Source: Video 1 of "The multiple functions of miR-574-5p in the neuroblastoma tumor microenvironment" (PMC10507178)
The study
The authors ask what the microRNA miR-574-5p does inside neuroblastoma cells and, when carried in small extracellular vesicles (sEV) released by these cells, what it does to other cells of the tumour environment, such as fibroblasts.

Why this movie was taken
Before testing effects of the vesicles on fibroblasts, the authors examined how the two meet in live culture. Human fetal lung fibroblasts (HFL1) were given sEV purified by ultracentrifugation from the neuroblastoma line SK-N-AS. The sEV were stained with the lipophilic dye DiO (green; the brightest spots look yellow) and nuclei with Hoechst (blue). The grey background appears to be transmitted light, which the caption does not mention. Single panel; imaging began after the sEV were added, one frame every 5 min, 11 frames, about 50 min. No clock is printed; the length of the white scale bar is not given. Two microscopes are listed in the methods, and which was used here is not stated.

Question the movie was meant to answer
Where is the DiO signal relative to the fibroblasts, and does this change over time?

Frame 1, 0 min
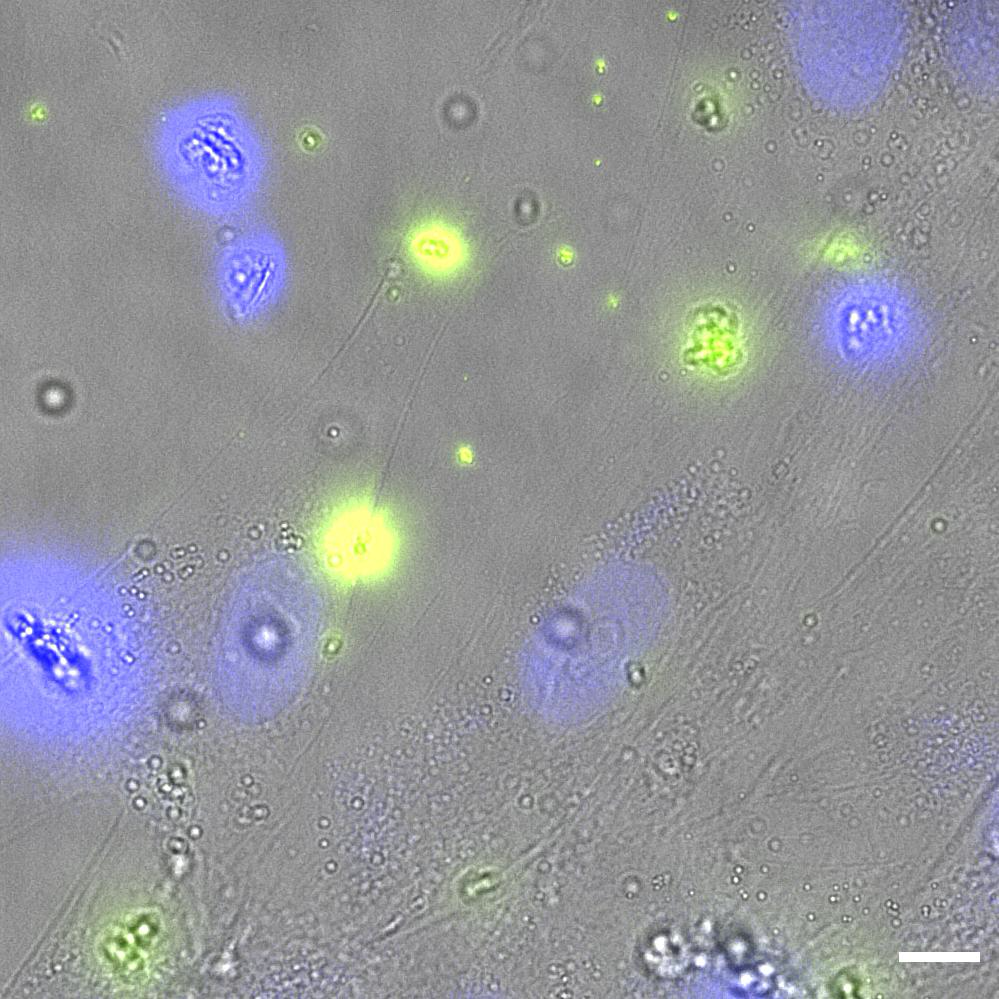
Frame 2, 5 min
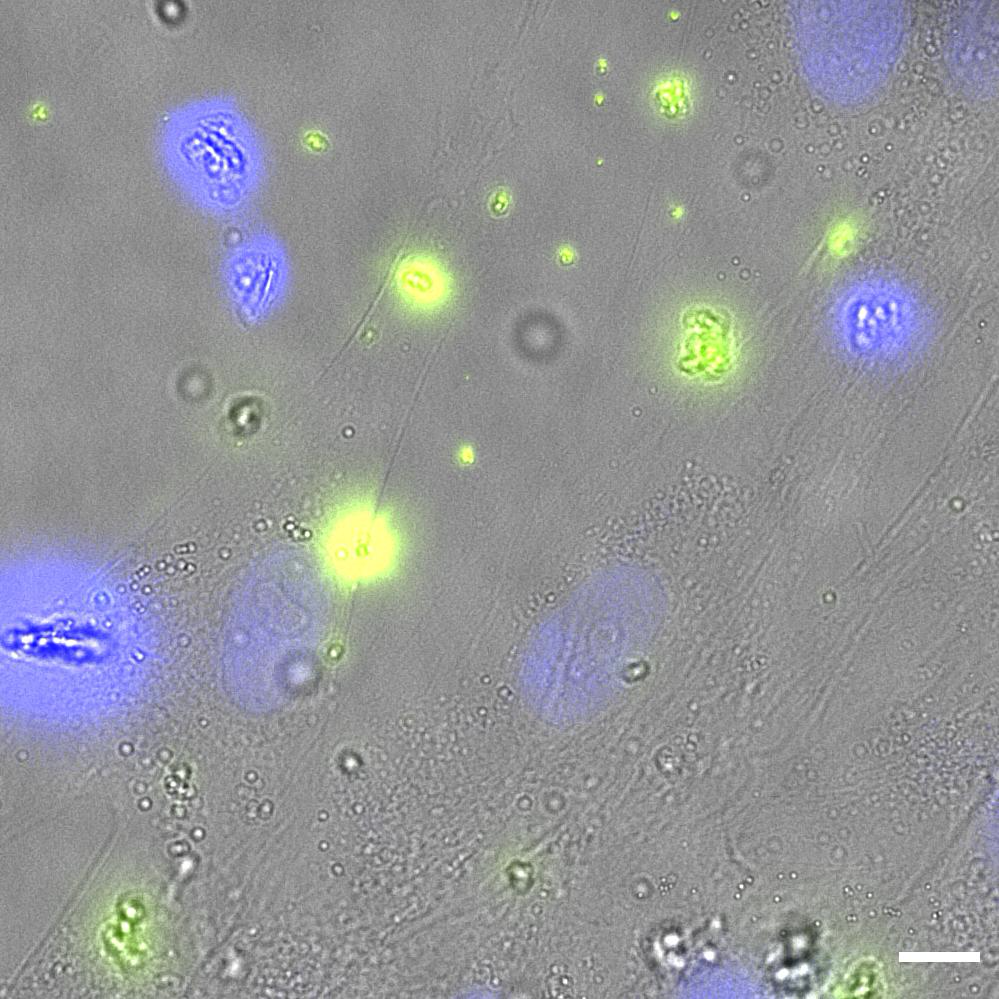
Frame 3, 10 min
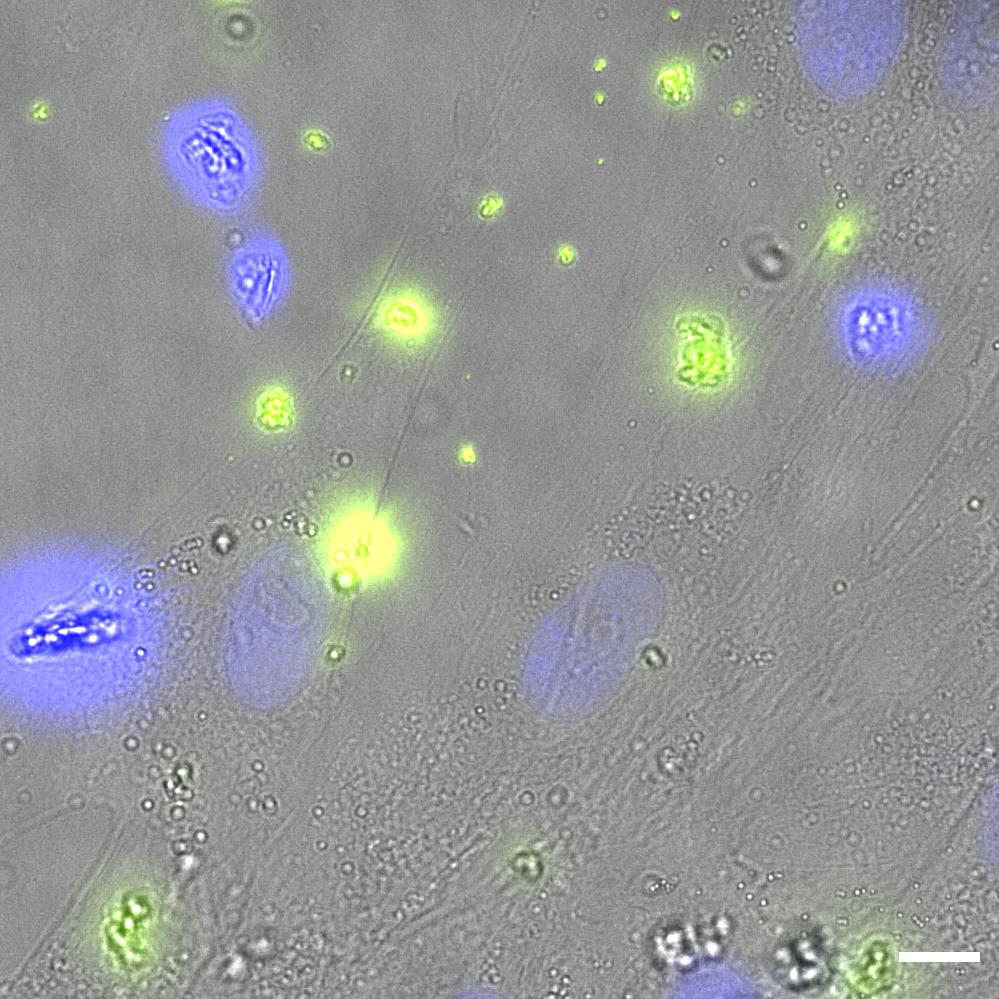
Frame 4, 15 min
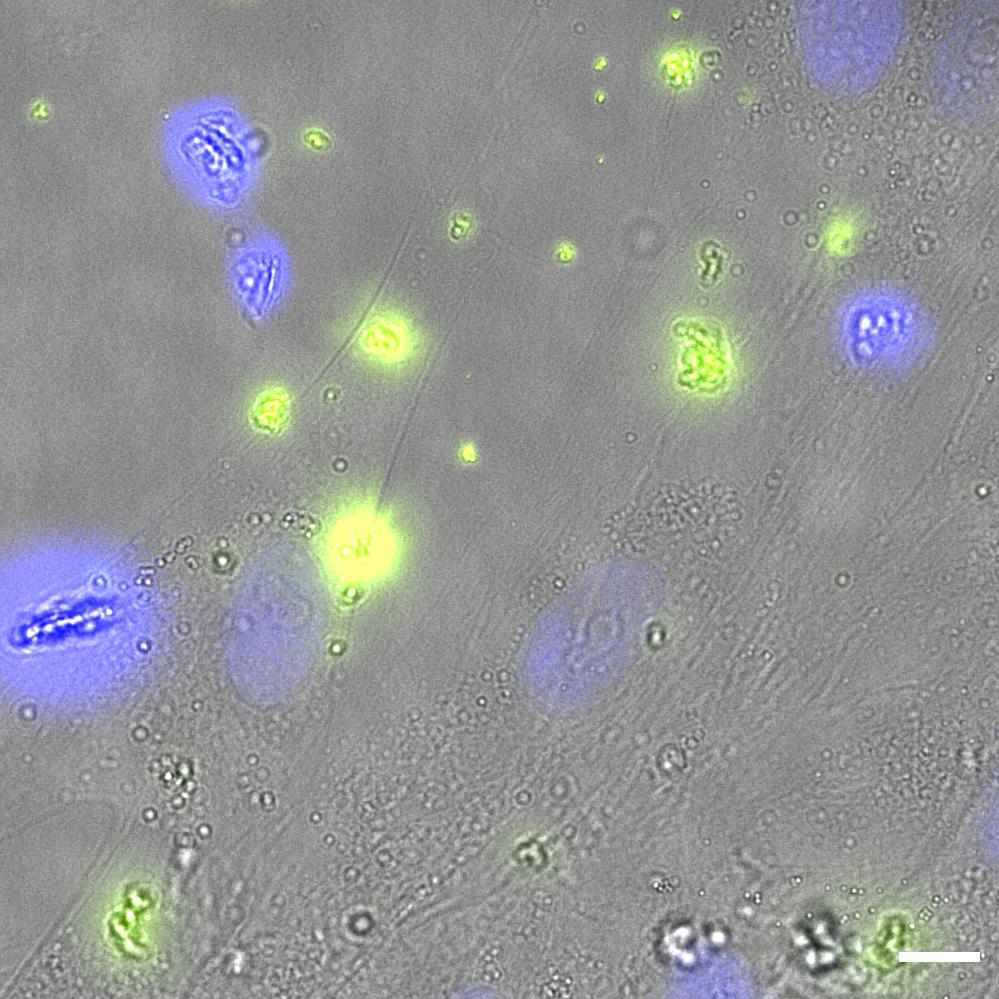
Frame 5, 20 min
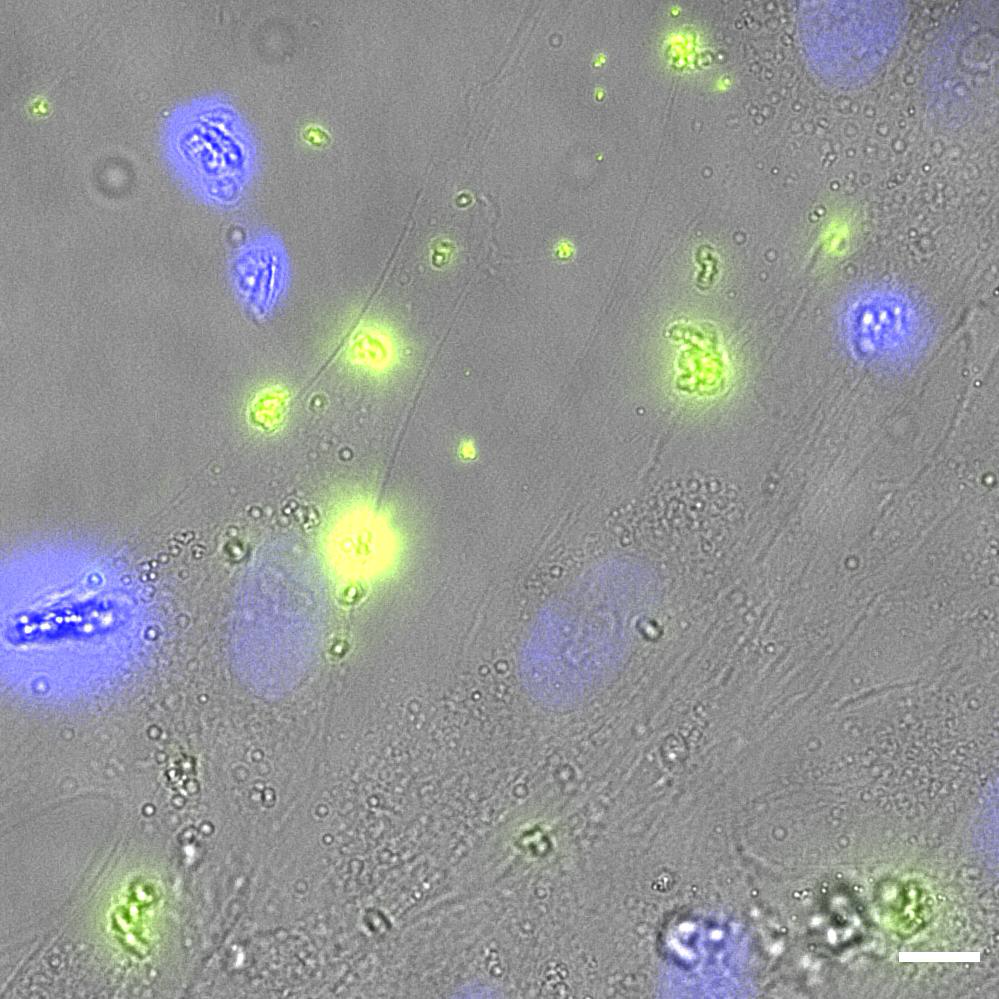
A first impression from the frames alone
Cargo streams toward the upper-right fibroblast for 40 min before that cell's nucleus jumps the opposite way. Weakly labelled bodies over the right-hand fibres, together with the lower-right DiO clump and its unlabelled debris, move toward the upper right until 35 to 40 min. The DiO clump covers roughly a nuclear length, about as fast as the inward cargo on the left process but in the opposite direction. The upper-right fibroblast's nucleus then creeps and jumps toward the lower left. Inference: these fibres may be the long leading process of that cell, with surface cargo flowing rearward along it, and the jump may be rear release followed by forward movement of the nucleus. If so, passive surface particles reported the cell's polarity well before the nucleus moved. The lower-right clump reverses in the recoil interval, which suggests mechanical coupling.

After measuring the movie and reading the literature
Surface cargo drifts against a sudden cell recoil
Small bodies lying on fibroblasts drift one way while one nearby cell's nucleus creeps and then jumps the other way, but the drift is not seen to come before the nuclear movement and the largest clump ends beside a different cell.

Fibroblasts crawl with a long front while the tail stays stuck, then let the tail go; material on their surface is commonly dragged from front to back. The first reader proposed that both occur here in one cell, the drag forecasting the release. Three needed tests cannot be run: the jumping cell's rear is outside the frame, no membrane label says which cell owns the fibres, and nothing marks actin. The test that could be run, timing, came out against a forecast.

The movements are real. After drift correction with immobile spots, 5 of 6 right-hand objects travel 93-170 px to the upper right, about 0.3-0.6 µm/min on an assumed 10 µm bar; the sixth moves 23 px. Left-hand cargo moves the other way in the same frames, so uniform medium flow is not the cause.

One nucleus jumps once: 172 px to the lower left between 40 and 45 min, with adjacent debris and a DiO streak moving 140 and 119 px. Displacement falls with distance over 15 objects, as expected if a cell snaps forward and pulls what it touches. Against this, the nearest neighbour nucleus moved only 9 px, and in the next interval the nucleus continued while the streak did not.

The proposed link is weak. The nucleus was advancing from the first measurable frame (tip y 102 to 195, frames 2-9), so the stream accompanies the movement. The DiO clump closes on a different nucleus at the right edge, gap 142 to 31 px, which suggests another owner, though the clump later withdraws and that nucleus is cut off. My earlier statement that a ring body ran fast against the recoil was a reading error; matched properly, it slows.

That correction leaves a modest point in the reader's favour: in the jump interval 6 of 6 stream objects slow or reverse. This fits mechanical coupling, but several shifts are only 5-8 px, the clump was already stopping, and its larger retreat comes one interval later.

The paper uses the movie as evidence of uptake; the text searched and Figs 4, 5, S4, S5 and S6 do not show these movements. The nearest work opened, rearward beads on 3T3 fibroblasts, is faster; inward virus transport and abrupt fibroblast tail retraction are also known. What remains is one unreplicated co-occurrence in one field. Mosaic membrane labelling and a wider field would decide ownership.

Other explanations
(a) First reader: fibres are the upper-right cell's leading process and the stream forecasts its jump. For: stream is antiparallel to that nucleus; the ring body runs toward that side. Against: creep is concurrent in all measurable frames; clump ends at another nucleus; the ring body, once correctly tracked, does not speed up over an anchored front but slows. Whole stream 10%; ring body alone 25%.
(b) The clump is inward cargo of the right-edge lower cell. For: gap closes 142 to 31 px and the clump slows there. Against: part of the closing is the nucleus edge moving left by 30 px; that nucleus is cut by the frame; the clump then withdraws. 55%.
(c) Passive carriage by a cell or cells moving to the upper right. For: clump and debris move together; the central nucleus shifts (-6,-11) in frames 2-9, partly upward with the stream. Against: that shift is far smaller than the stream. Texture correlation could not decide. 25%.
(d) Mechanical coupling of the stream to the recoil. For: 6 of 6 slow or reverse in the jump interval. Against: shifts of W1-W3 are only 5-8 px, the clump was already stopping, and its larger backward step comes one interval later. 50%.
(e) Drift, refocus or splice. Against: static spots move about 1 px at the jump. Under 2%.
(f) Medium flow. Against: left-hand cargo moves the opposite way in the same frames (peak -10,+17). The immobile spots alone do not exclude it, since they may be stuck to glass. 3%.

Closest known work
Nearest opened: PMC5299216: beads on Swiss 3T3 lamellipodia move rearward at about 47 nm/s, with actin. Same: directed surface particles on fibroblasts. Differs: placed beads, about 5-10 times faster, no nuclear movement followed.
PMC2518865 (opened): bound virus carried inward along HeLa protrusions at 2.2 µm/min by actin retrograde flow. Differs: cell, cargo, speed.
PMC10881163 (opened): states that fibroblast tail retraction is irregular and abrupt, often passive on adhesion release. Differs: background statement in a keratinocyte study.
PMC8043254 (opened): in fibroblasts actin retrograde flow moves the nucleus away from the leading edge. Differs: nucleus moves with the flow there; against the stream here.
PMC12849310 (abstract only): in detached Dictyostelium surface particles did not follow cortical flow.
Left as new: only the unreplicated co-occurrence, in one field, of antiparallel debris drift with one cell's creep and jump, and a brief slowing of 6 of 6 drifting objects at the jump.

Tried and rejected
Eye position of the ring body in frame 10 (used): wrong by about 30 px, corrected by matching in a check, claim withdrawn; the match for frames 10-11 started from the wrong position and is not used. Whole-frame phase correlation mixes cells and background. First template tracks failed for mis-seeded spots, W1, W2 and upper-right debris; not used. Tile field recovers the bright left cargo but is too sparse on the fibres. Ensemble texture correlation recovers the left cargo but on fibres is stretched along the axis with nearly equal lobes, so it neither shows nor excludes bulk flow. Central granules matched at 0.16-0.20 and the middle DiO clump at 0.32: the first unused, the second weak. Upper-right nucleus is cut by the frame in frames 2-7, so tip position at three thresholds was used.

